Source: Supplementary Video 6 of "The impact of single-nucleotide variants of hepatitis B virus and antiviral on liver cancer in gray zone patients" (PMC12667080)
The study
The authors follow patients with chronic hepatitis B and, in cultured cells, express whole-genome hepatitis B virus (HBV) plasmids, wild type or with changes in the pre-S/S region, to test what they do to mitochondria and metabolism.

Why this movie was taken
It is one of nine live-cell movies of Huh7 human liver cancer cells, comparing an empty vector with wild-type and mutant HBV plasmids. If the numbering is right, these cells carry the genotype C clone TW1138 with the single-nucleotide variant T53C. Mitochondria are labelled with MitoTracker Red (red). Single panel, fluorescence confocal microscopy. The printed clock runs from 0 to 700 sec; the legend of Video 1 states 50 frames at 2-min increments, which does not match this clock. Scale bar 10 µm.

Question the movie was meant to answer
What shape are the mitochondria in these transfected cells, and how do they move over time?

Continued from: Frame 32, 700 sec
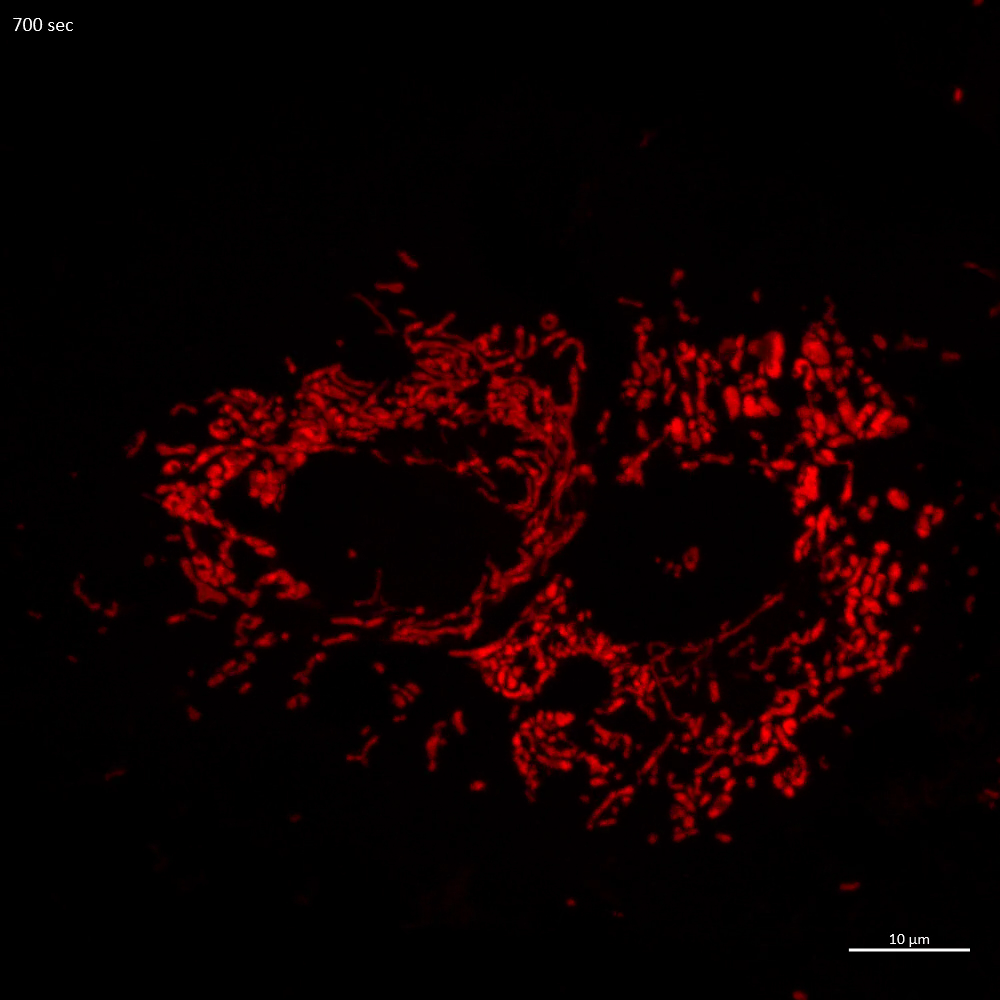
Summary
Mitochondrial form reflects membrane fusion, division and transport along microtubules. Two neighbouring Huh7 cells keep their mitochondria crowded around the nuclei throughout. At 0 sec one cell is mostly tubular, while its neighbour has more rods, beads and thick bodies, and this contrast survives to 700 sec. Most mitochondria bend or shift locally, while scattered peripheral ones move farther, with possible transport of about 6 µm between 350 and 400 sec. Thin processes, probably pulled by motors, come and go in the tubular cell (300, 400, 450 and 700 sec) and in its neighbour, from a thick body (100 sec) and over the nucleus (250 to 600 sec). Links also form and break: in the neighbour an arched tubule joins by 250 sec, parts by 650 sec and partly rejoins, while in the tubular cell a hooked tubule detaches by 500 sec and meets another rod by 650 sec. A bridge to a thick body lasts about 200 sec. These changes stay local, without net fragmentation. Widespread MitoTracker signal is consistent with energized mitochondria at loading, but does not measure their membrane potential during filming.

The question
The movie answers it partly. Shape is clear: slender, curved and branched tubules dominate one cell, whereas the other mixes tubules with short rods, beads, thick bodies and rings (0, 250 and 700 sec). Movement is mainly bending and small displacements, with occasional longer shifts and transient extensions, once a shared drift of about 1.7 µm is removed. Speeds are lower limits, because images update only about every 50 sec, 200 sec is missing and the clock disagrees with Video 1's legend. One optical plane cannot separate fusion or fission from contact or focal drift. In the companion movie that is probably the empty vector, mitochondria are mostly slender, with few thick bodies, and images 50 sec apart resemble each other less than here (correlation about 0.6 against 0.73). That could mean slower rearrangement here, but crowding and thickness also raise the value. In two other companion movies, thin processes also cross a nucleus, so they are not peculiar to this plasmid. With few cells, no transfection marker and uncertain video identity, the movie cannot show what T53C does.

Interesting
First, a ring about 1.7 µm across at the tubular cell's upper edge appears in every image. It could be a self-fused mitochondrion or an indented sphere: after experimental uncoupling, most ring-shaped mitochondria had no through hole [PMC5762872]. Confidence is high for persistence, low for stress. Test with fast super-resolution z-stacks, photoactivated matrix protein and a potential sensor.

Second, small mitochondria lie within both nuclear outlines for 700 sec; after removing drift, the largest stays within about 0.5 µm in the neighbour and a small one shifts about 1 µm in the tubular cell. They may be confined in a nuclear groove or a thin cytoplasmic layer. Confidence is high for persistence, low for confinement. Test with a lamin label and z-stacks.

Third, a mitochondrion at the neighbour's edge seems to stretch to 5 µm (300 sec), recoil and divide (450 to 500 sec); the two products' summed signal nearly matches the original, and the shorter one ends about 13 µm away by 700 sec. This suggests fission coupled to directed transport. Confidence is moderate for division, low for one continuous identity. Test with second-scale imaging of a photoactivated mitochondrion, labelled Drp1 and microtubules.

